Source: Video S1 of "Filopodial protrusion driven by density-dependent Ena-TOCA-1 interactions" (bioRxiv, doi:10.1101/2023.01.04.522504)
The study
The authors examine TOCA-1, a membrane adaptor protein with F-BAR and SH3 domains, and its relation to actin regulators in filopodia (thin, actin-rich protrusions). They use retinal ganglion cell axons growing out of eye explants dissected from Xenopus embryos and cultured for about a day on laminin-coated glass.

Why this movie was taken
It is part of the basic description of where TOCA-1 is found in a living axonal growth cone, with no mutant or drug. The embryo was micro-injected with RNA for mNeonGreen-tagged full-length TOCA-1 (green) and GAP43-RFP, a plasma membrane marker that shows the cell outline (magenta); strong overlap of the two looks white. Single panel with both channels merged, imaged by TIRF-type (HILO) illumination close to the glass. Frames are 2 s apart, from 0 to 240 s, with the clock printed at top left. Scale bar 10 µm.

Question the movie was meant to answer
Where in the growth cone is TOCA-1 found, and how does its distribution change over time as the cell edge and its protrusions move?

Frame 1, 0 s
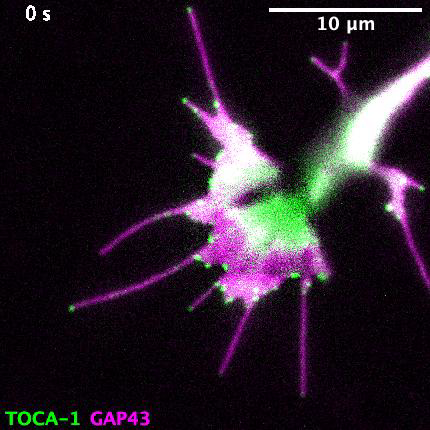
A retinal ganglion cell axon ends here in a growth cone, the motile structure that pulls on laminin and steers the axon. Its thick centre receives organelles and microtubules from the shaft, while actin polymerisation at the thin periphery pushes out lamellipodial veils and filopodia, opposed by retrograde flow and retraction. TOCA-1 could link membrane to that machinery: in other work its F-BAR domain binds curved, phosphoinositide-rich membrane, its SH3 domain recruits actin regulators such as N-WASP, and it binds active Cdc42. The movie asks whether TOCA-1 gathers where the edge is moving, and for how long.

At this moment the growth cone is spread, with several filopodia up to about 7 µm long and more protrusions along the axon. TOCA-1 occupies two pools. A diffuse one fills the centre and axon, probably cytosolic protein in the thicker cytoplasm. The other forms discrete puncta strung along the leading edge, at or near filopodial bases and at some tips, standing out against GAP43-marked membrane, so they are not simply extra membrane. Filopodial shafts carry mostly GAP43, and several tips have little TOCA-1, so tip occupancy is selective. One frame cannot tell which puncta mark protruding, stalled or retracting membrane, or endocytic sites.

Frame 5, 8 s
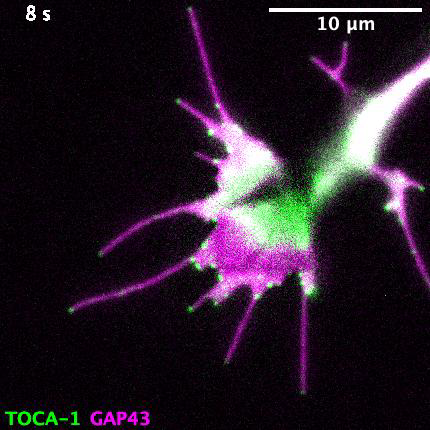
The growth cone is mostly pulling its veils in while its longest filopodia hold still, probably because retrograde actin flow and contraction outpace polymerisation along those stretches of edge. Membrane between protrusions recedes by roughly 0.5-1 µm, leaving the lower edge scalloped, and the corner nearest the axon folds onto the base of the neighbouring filopodium. TOCA-1 puncta stay with this receding edge, and those at the corner converge into one bright cluster at that base. Edge puncta therefore last for seconds and are not confined to advancing membrane; membrane gathering may add to the cluster's brightness.

Filopodia behave independently. The short upper one extends steadily by about 0.4 µm with TOCA-1 at its tip, whereas one on the lower edge, with little tip TOCA-1, shortens by nearly 1 µm. That hints at a link with growth, but a long, nearly stationary filopodium also keeps its tip punctum, so TOCA-1 there does not by itself predict extension.

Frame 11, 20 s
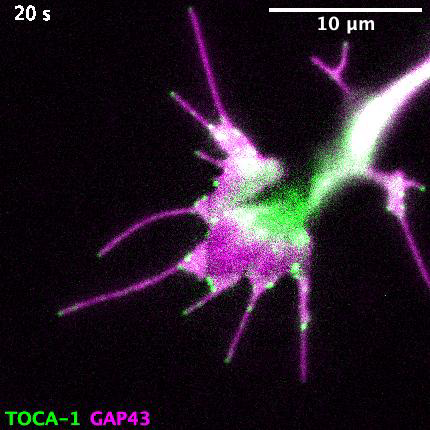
The growth cone now pushes small veils outward along existing filopodia, and TOCA-1 rides at their fronts. On the side facing away from the axon, membrane advances about 1 µm along the base of the longest lower filopodium, with TOCA-1 puncta edging the new triangular veil. Elsewhere webbing still recedes, so protrusion is local.

At the corner nearest the axon, the earlier cluster moves steadily outward, about 2.4 µm in 12 s (0.2 µm/s), at the front of a thin membrane sleeve. Other puncta gather at the base and shift inward. The outward punctum moves against the filopodium's own shortening of about 0.7 µm, so retrograde flow cannot be carrying it. Actin assembly advancing the sleeve is the likelier explanation; motor transport or a travelling membrane fold could also fit.

The longest lower filopodium and the short upper one lengthen by roughly 0.6-0.8 µm with TOCA-1 at their tips, while the stationary curved one keeps its tip signal too. This strengthens the association with growth without making TOCA-1 a sufficient trigger.

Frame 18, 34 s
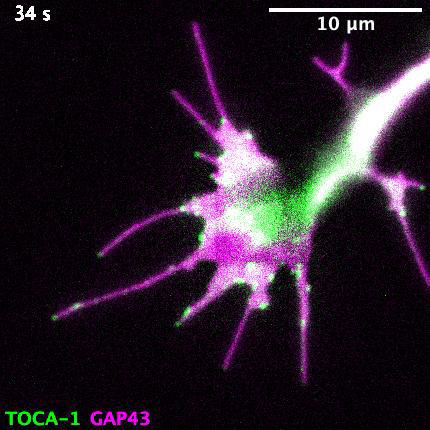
The growth cone is shifting protrusion along its edge, and TOCA-1 tracks the fronts of its veils closely. Two neighbouring veils on the lower edge push out along their filopodia with TOCA-1 puncta at the front: one front moves about 2.3 µm in 14 s, the other about 1.4 µm. A smaller veil advances at the base of the curved filopodium. TOCA-1 probably supports local actin assembly there, whether by travelling with the membrane or by being re-recruited as it advances.

These sites are transient. The triangular veil on the longest lower filopodium collapses and its puncta thin out. At the corner, the base cluster disperses and the sleeve punctum stalls.

Tip behaviour mostly supports the earlier link with growth. The longest lower filopodium and its neighbour, both TOCA-1-tipped, gain about 0.5 and 0.8 µm. The short upper one stalls as its tip TOCA-1 fades. The longest upper one, already dimmer at its tip than at the start, draws back about 0.9 µm and loses most of the rest. One lower filopodium is an exception, gaining about 0.4 µm while its signal halves. Visible tip TOCA-1 therefore seems unnecessary for every extension, although a tip lifting off the glass could also dim.

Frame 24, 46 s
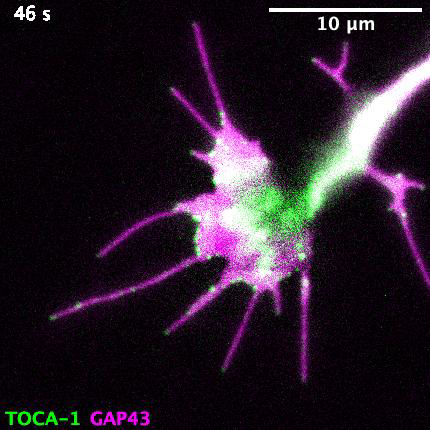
The growth cone now fills the notch beside the corner filopodium with a veil, probably by branched actin assembly that briefly outruns retrograde flow. Membrane advances almost 1 µm, mostly by 42 s, and TOCA-1 puncta line the new front. They also line the edge facing away from the axon as it creeps out about 0.5 µm.

Other TOCA-1 sites turn over. The neighbouring sleeve recedes, leaving a thin spike where its bright front punctum had been. TOCA-1 fades at the spike's tip, so it may mark where a filopodium emerges without needing to persist there.

On the corner filopodium, the stalled sleeve punctum returns about 2.6 µm inward (0.2 µm/s) with a GAP43-rich swelling while the tip holds still, suggesting sleeve collapse. Base puncta drift inward more slowly, near 0.1 µm/s, and end up behind the new edge. That speed would fit retrograde flow, though endocytic carriers remain possible.

The adjacent lower filopodium extends about 0.9 µm with tip TOCA-1 that finally dims.

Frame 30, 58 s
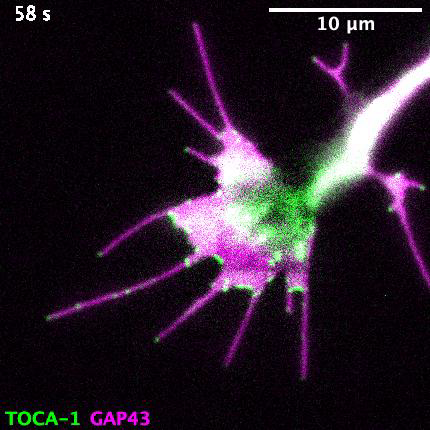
The growth cone switches to more coordinated veil protrusion, and TOCA-1 puncta merge into nearly continuous bands along the advancing fronts. Beside the curved filopodium, the edge sweeps out about 1.6 µm, mostly by 54 s, with TOCA-1 lining it. Next to the corner filopodium, a new veil advances about 1.2 µm, bridging to the short spike; its band is sharpest late. Older clusters stay behind this front, so the band probably forms by fresh recruitment, where TOCA-1 could promote branched actin assembly.

Between the longest lower filopodium and its neighbour, the notch deepens slightly, gains a bright TOCA-1 spot by about 52 s, then fills by roughly 0.8 µm. This order fits recruitment preceding protrusion, though one site cannot show cause. Meanwhile the spike slides sideways and the membrane it leaves recedes, still carrying TOCA-1 puncta, so advance is not required for its presence.

Two filopodia with tip TOCA-1 lengthen by 0.4-0.7 µm, while one with little tip signal shortens by about 0.4 µm.

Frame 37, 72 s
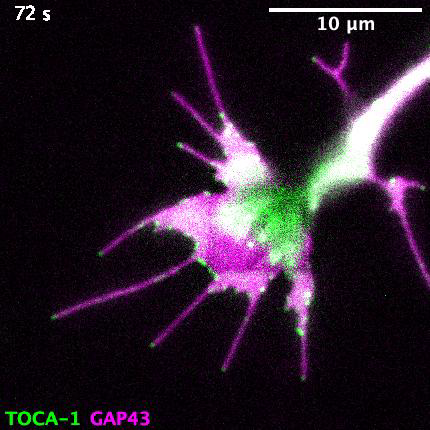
The growth cone concentrates protrusion at three sites, and TOCA-1 marks each front. Beside the corner filopodium, the banded veil overtakes the short spike and advances about 2.7 µm at roughly 0.2 µm/s, slowing near the end. As it narrows into a sleeve on the shaft, its band condenses to one bright punctum. The filopodium's tip barely moves, so the sleeve probably advances by its own actin assembly along an existing bundle, as the earlier one seemed to.

The veil beneath the curved filopodium climbs that shaft in the same way, gaining a further 1.2 µm or so by 68 s with TOCA-1 at its leading corner. It then stalls as its rim turns ragged and the signal dims, while the filopodium's tip stays put.

In the notch beside the longest lower filopodium, TOCA-1 spreads from a spot into a band as membrane fills in by almost 1 µm, extending the earlier recruitment-then-advance sequence. The adjacent veil shows the reverse: its band breaks into sparse puncta as advance gives way to slight recession, suggesting TOCA-1 disperses when protrusion stops.

Three filopodia with tip TOCA-1 lengthen by 0.3-0.6 µm, and two dimly labelled upper ones shorten slightly. The longest lower filopodium, however, shortens about 0.4 µm with its tip still labelled, so occupancy does not guarantee growth.

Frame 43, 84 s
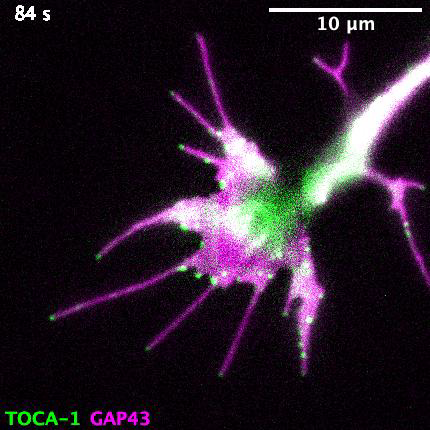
The growth cone redistributes protrusion again: the veil along the curved filopodium collapses while the notch beside the longest lower filopodium keeps filling. The collapsing veil draws back about 2 µm toward the centre, and TOCA-1 remains as a punctum at its receding edge. Membrane gathers behind it, probably as contraction and retrograde flow outpace assembly. The filopodium's tip barely moves, so its bundle appears to outlast the veil.

In the notch, membrane advances about 1 µm behind a TOCA-1 band that breaks into separate puncta late, so a continuous band may mark only active assembly. A punctum also leads new membrane into the cleft below the upper filopodia.

On the corner filopodium, the sleeve punctum moves out another 1.6 µm (about 0.13 µm/s) but weakens, while a TOCA-1-tipped spike emerges from the veil's side, hinting that veil sites can seed filopodia.

Two TOCA-1-tipped lower filopodia lengthen by 0.4-0.5 µm; the unlabelled longest upper one shortens similarly.

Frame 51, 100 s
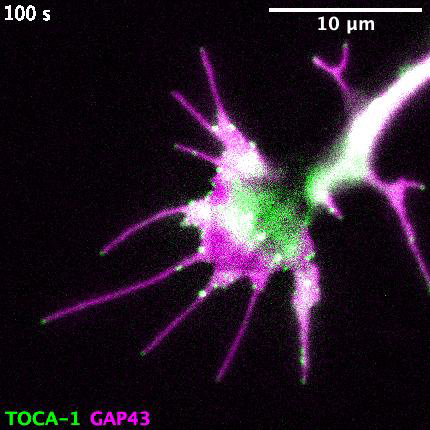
The growth cone reverses its lower-edge protrusion while the neighbouring axon end grows a new filopodium. This appears as a bud by 90 s, carries TOCA-1 at its tip by 92-94 s, then elongates to about 1.7 µm. The bright punctum stays almost in place as the tip passes it, fitting a role in initiation better than one in sustained elongation, although its bud precedes a clear punctum.

Beside the longest lower filopodium, the notch that had been filling recedes by over 1 µm. A TOCA-1 punctum is left on the shaft, supporting the idea that a fragmented band marks failing protrusion. Behind this withdrawing edge, TOCA-1 puncta lie well inside the membrane; one drifts inward by roughly 0.6 µm at 0.07-0.08 µm/s until about 92 s, a speed that fits retrograde flow or an endocytic carrier. On the next filopodium a punctum instead moves about 1 µm outward, another likely sleeve front. The corner's side spike merges into its veil, while new membrane fills the cleft above the curved filopodium by roughly 0.7 µm, lined with TOCA-1 puncta.

TOCA-1-tipped lower filopodia lengthen by 0.4-0.6 µm. The longest upper one, dim at its tip, shortens by about 1 µm, mostly by 90 s. The labelled curved one does neither.

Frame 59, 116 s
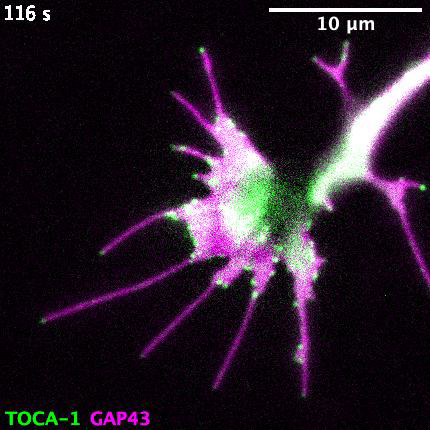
The growth cone renews protrusion around its curved filopodium and sprouts a new spike in the cleft above it. There, a TOCA-1-lined veil advances about 0.7 µm by 108 s, its puncta condense into a bright cluster by 110 s, and a TOCA-1-tipped spike is evident by 114 s. Another TOCA-1 spot remains at its base. The order fits TOCA-1 helping convert a veil into a filopodium, although the surrounding veil also draws back, which helps expose the spike.

Below the curved filopodium, a near-continuous TOCA-1 band accompanies almost 1 µm of veil advance, again matching bands to active protrusion. Meanwhile the next-but-one filopodium's sleeve collapses, its punctum returning about 1.3 µm inward.

The axon's newborn filopodium shortens by about 0.8 µm, so initiation did not ensure persistence. The corner filopodium lengthens by about 0.9 µm, leaving shaft puncta behind at a small side swelling. The longest upper filopodium gains tip TOCA-1 without extending, further separating tip recruitment from immediate growth.

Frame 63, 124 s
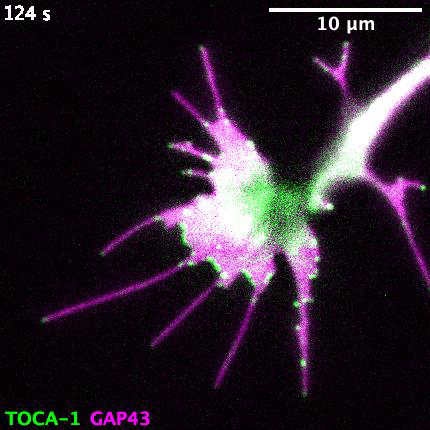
The growth cone launches coordinated veil protrusion along its lower edge, and TOCA-1 reorganises from scattered puncta into bands. In the notch beside the longest lower filopodium, a TOCA-1 spot brightens by 120 s, stretches into a band by 122 s and leads the rest of an advance totalling about 1 µm. This repeats the earlier recruitment-to-band sequence at the same site, fitting local promotion of branched actin assembly. The next notch and the edge below the curved filopodium follow with banded advances of about 0.5 µm.

The adjacent filopodium, which had lengthened steadily until about 110 s with TOCA-1 at its tip, now shortens by about 1 µm. Its tip signal had already fallen before this retraction, so loss of TOCA-1 may accompany the switch from growth to withdrawal. Veils still grow at its base, so veil and bundle dynamics remain separable.

The new cleft spike lengthens about 0.7 µm with TOCA-1 at its tip, which dims late. The longest upper filopodium's tip signal falls from its peak but persists, without growth so far.

On the corner filopodium, the swelling flattens as its puncta separate, one moving inward about 1.2 µm and the other outward about 0.4 µm. Retrograde flow alone cannot explain both; spreading of the membrane fold might.

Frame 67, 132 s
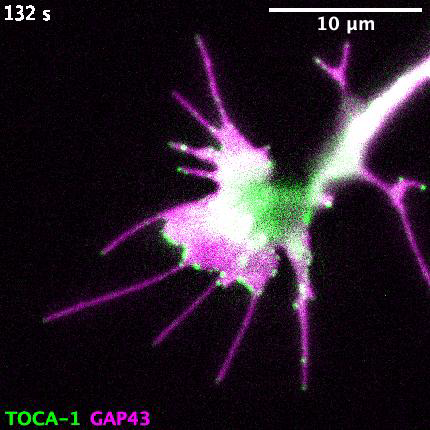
The growth cone pushes hardest between the curved and longest lower filopodia, filling out the webbing below the curved one. Membrane there advances about 1.2 µm, mostly by 128 s, and its TOCA-1 band travels with the front, again matching local actin assembly. As advance slows, the band persists, so a continuous band does not strictly report ongoing protrusion, as earlier notes suggested. In the two notches further along, fronts gain about 0.6 µm while their bands break into puncta, one reforming by 132 s, consistent with rapid TOCA-1 turnover.

The corner veil narrows and its filopodium shortens about 0.5 µm. A shaft punctum moves inward roughly 1.5 µm, probably with collapsing membrane.

The longest upper filopodium ends its stall and lengthens about 0.7 µm from about 126 s. Its tip TOCA-1 had peaked near 116-118 s and stayed raised until then, with only a lower second rise near 128 s, so recruitment preceded this extension by some 8-10 s. The spike nearest the curved filopodium regains tip signal and extends slightly. On its neighbour, a punctum appears to leave the stationary tip, moving inward about 0.9 µm, fitting retrograde flow or membrane transport.

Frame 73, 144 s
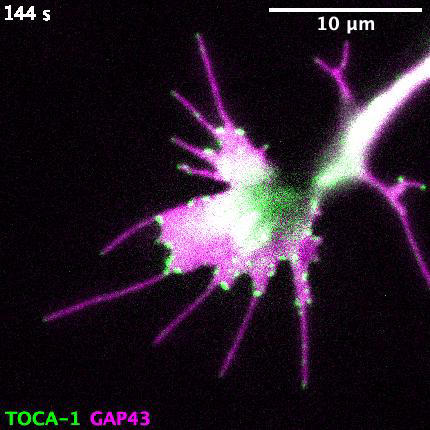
The growth cone keeps protruding along its longest lower filopodium while neighbouring webbing collapses, and TOCA-1 marks both sites. The veil below the curved filopodium advances about 1.3 µm, its TOCA-1 band travelling with the front. The band that outlasted the last advance may therefore have marked a site still competent for actin assembly. Beyond it, webbing in the next two notches recedes by up to 1 µm. Bands break up, leaving bright puncta at the tips of membrane cones on the filopodial shafts, probably because the bundles anchor membrane there against contraction.

Beside the corner filopodium, a lateral veil bulges out with TOCA-1 at its rim by 138-140 s, then becomes ragged as rim signal thins, suggesting brief recruitment. TOCA-1 also gathers at the upper filopodial bases with only slight webbing growth, and along a nearly still edge above the curved filopodium.

One lower filopodium shortens about 0.4 µm; a longest-upper neighbour gains tip TOCA-1 without clear extension, again separating tip recruitment from immediate growth.

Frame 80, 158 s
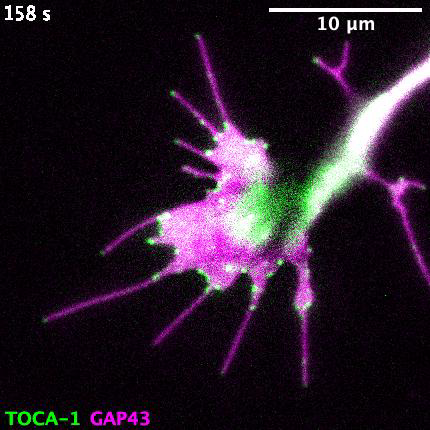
The growth cone moves protrusion from the veil below the curved filopodium to the cleft above it. The lower veil persists to about 152 s, then collapses by up to 1 µm as its TOCA-1 band fragments. It leaves a TOCA-1-tipped spike and a punctum about 0.8 µm further out on the longest lower shaft, so puncta can persist, and even move outward, during collapse.

In the cleft, a bright TOCA-1 spot at a filopodial base by 152 s precedes most of a membrane advance exceeding 1 µm, again fitting recruitment before actin assembly. A TOCA-1 band also leads veil growth beside the longest lower filopodium. Nearby, a GAP43-rich punctum moves inward about 1.2 µm, consistent with retrograde flow or endocytosis.

On the axon-facing side, small protrusions bulge out, then withdraw by 158 s as thick cytoplasm fills the neck, possibly through cytoplasmic inflow or settling toward the glass. The second upper filopodium gains tip TOCA-1 without lengthening.

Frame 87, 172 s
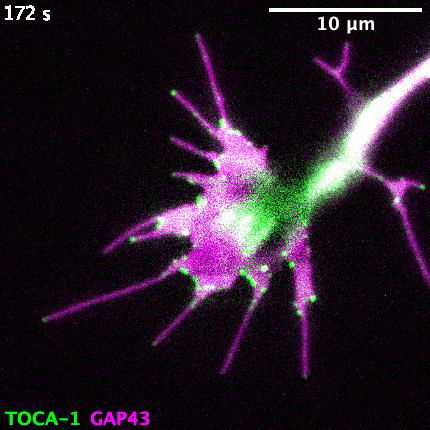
The growth cone turns a collapsing veil edge into a growing filopodium. The TOCA-1-tipped spike below the curved filopodium extends by about 1.2 µm while the membrane below its base recedes by roughly 1 µm. Its tip truly advances, so the spike is more than a remnant exposed by collapse. TOCA-1 stays at the tip throughout, consistent with sustained actin assembly there, though not proof that it drives it.

Beside the longest lower filopodium, a nearly continuous TOCA-1 band moves outward with almost 1 µm of veil advance. The shaft punctum next to it returns about 1.3 µm inward, probably with its collapsing sleeve.

In the cleft above the curved filopodium, TOCA-1 brightens by 162 s and then separates into a spot on the neighbouring shaft and a larger cluster on the advancing edge. That neighbour gains tip TOCA-1 by 162-164 s, mostly before lengthening about 0.7 µm, then loses it. By contrast, the second upper filopodium stays brightly tipped without growing, and the corner filopodium shortens about 0.5 µm as its sleeve broadens with TOCA-1 at the outer margins.

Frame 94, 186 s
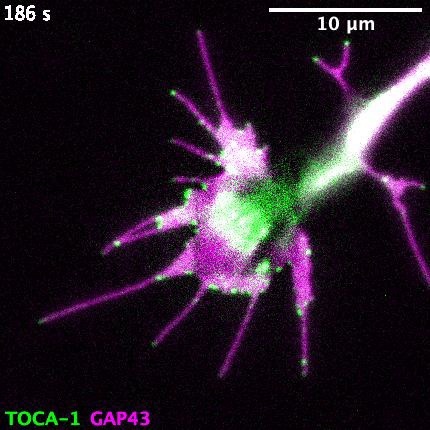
The growth cone bridges neighbouring lower filopodia with a fresh veil, and TOCA-1 again tracks its front. Between the middle two, TOCA-1 puncta line the edge by 180 s as it advances about 1 µm, merge briefly into a short band near 182 s, then separate again, fitting rapid exchange at sites of branched actin assembly. A large punctum behind this edge barely moves while the front passes outward, so not every punctum follows the edge or retrograde flow. On the longest lower filopodium, a new membrane sleeve carries TOCA-1 about 1.4 µm outward.

The TOCA-1-tipped spike extends another 1 µm toward the curved filopodium's end, strengthening its link with sustained growth. In the cleft above, a cluster moves outward on advancing membrane as webbing beside it recedes. By contrast, the branched axonal filopodium gains TOCA-1 at both tips without lengthening.

Centrally, dense, TOCA-1-rich cytoplasm spreads forward while the neck thins, suggesting cytoplasmic inflow, although settling toward the glass could look similar.

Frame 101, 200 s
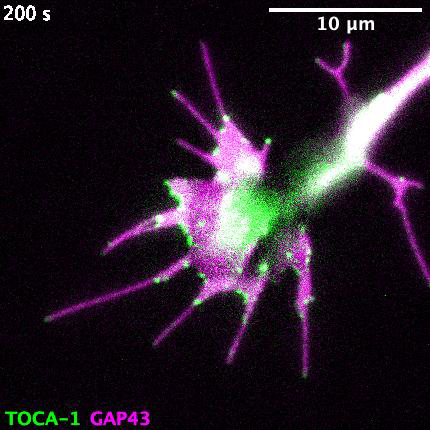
The growth cone broadens its veil above the curved filopodium while its lower veil retracts, and TOCA-1 bands track both changes. In the cleft, TOCA-1 clusters merge by 190 s into a band on membrane that engulfs a thin spike. Its leading corner advances about 1.5 µm, mostly by 192 s, and the band then persists at a slower edge, again consistent with continued competence for actin assembly.

Between the middle lower filopodia, the edge is continuously banded at 188 s, breaks into puncta by 192 s, then recedes almost 1 µm. Puncta nevertheless move about 1.5 µm outward on the flanking shafts, one while its filopodium shortens about 1 µm, so retrograde flow cannot explain them; sleeve advance could.

The TOCA-1-tipped spike coalesces with the curved filopodium as its tip signal fades, suggesting bundle zippering. A new TOCA-1-tipped spike emerges on the axon-facing side, partly exposed by receding membrane. From about 190 s the longest upper filopodium draws back about 0.8 µm, after its tip TOCA-1 had dimmed, which fits the link between tip signal and growth. The longest lower one, however, loses about 0.4 µm with its tip still labelled, and the branched axonal filopodium's tips dim without clear length change.

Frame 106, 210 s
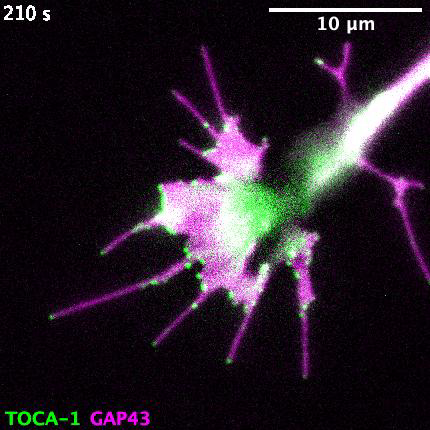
The growth cone is building one broad veil around the base of the curved filopodium. Above that filopodium, the TOCA-1 band stays nearly continuous while the concave edge fills steadily by about 1.2 µm (roughly 0.12 µm/s) and straightens. This banded site first slowed, then advanced again, supporting continued competence for actin assembly. Membrane below the filopodium also pushes out; the two sides engulf its base cluster into a GAP43-rich swelling while the tip holds still, so the veil climbs an existing bundle.

Between the middle lower filopodia, the veil fills out on one side as its TOCA-1 band resolves into puncta, while the opposite membrane cone recedes about 1 µm, leaving a punctum on the shaft. On two upper filopodia, TOCA-1 puncta move 0.7-1 µm outward, one with clearly widening webbing, probably as sleeve fronts.

One of the middle lower filopodia gains strong tip TOCA-1 at 204-208 s, just as its long retraction ends, and has begun to creep out by 0.2 µm at 210 s. This order suggests recruitment may help switch a tip back to growth. Elsewhere tip TOCA-1 turns over separately: the other middle lower filopodium and one axonal branch gain signal without lengthening, the second upper loses it without shortening, and the axon-facing spike dims without extending.

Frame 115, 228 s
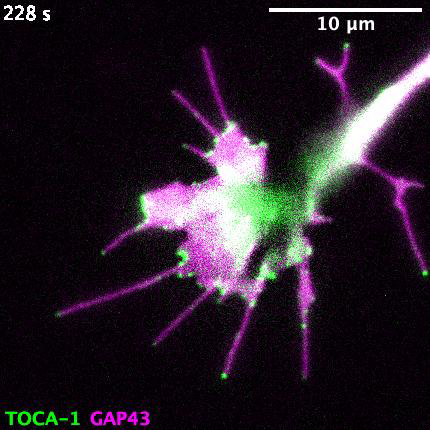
The growth cone continues its broad veil along the curved filopodium and closes a gap near the axon-facing corner. The banded front above the curved filopodium advances steadily by another 1.2 µm (about 0.07 µm/s, slower than before) while the filopodium's tip stays still, so TOCA-1 can remain at one front through sustained protrusion. At the gap, TOCA-1 brightens by 220 s, forms an intense band by 222-224 s, then condenses into a bright spot as thin membrane bridges towards the corner filopodium. Branched actin assembly probably drives both. At the base of the longest lower filopodium, a band curls into a hook on advancing membrane.

Its neighbour two along, which regained tip TOCA-1 as its retraction ended, now extends about 1.1 µm with a bright tip throughout, so the signal preceded and then accompanied growth. On the long axonal filopodium the order differs: it shortens by about 0.7 µm by 216 s, then holds still while its tip TOCA-1 becomes and stays intense. The longest lower filopodium loses about 0.5 µm while labelled, and a GAP43-rich spike near the neck extends with little tip TOCA-1. Tip TOCA-1 therefore often accompanies growth but is neither sufficient nor visibly required.

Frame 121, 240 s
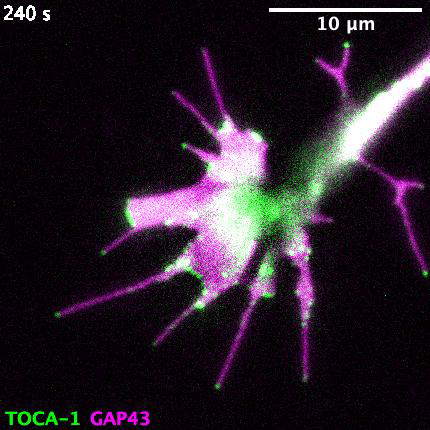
The growth cone ends the movie extending one narrow veil while the webbing beside it collapses. Along the curved filopodium, the front advances about 1 µm (0.08-0.1 µm/s) behind a persistent TOCA-1 band while the tip stays still, fitting sustained actin assembly along an existing bundle. Between the longest lower filopodium and its neighbour, the edge draws in by up to 1 µm, mostly after 232 s, yet it too is banded by 240 s, so bands do not report direction of movement.

The recent bridge toward the corner filopodium does not last, and webbing beside it opens. Its bright TOCA-1 spot moves about 1.2 µm outward, and another cluster leads membrane along the neighbouring filopodium, probably as sleeve fronts.

The lower filopodium that regained tip TOCA-1 near 206 s stays labelled and gains another 0.6-0.7 µm, while an axonal branch stays bright at its tip without growing. Overall, TOCA-1 redistributes within seconds among moving edges and is most often bright at tips that are lengthening; its causal role in protrusion remains untested here.

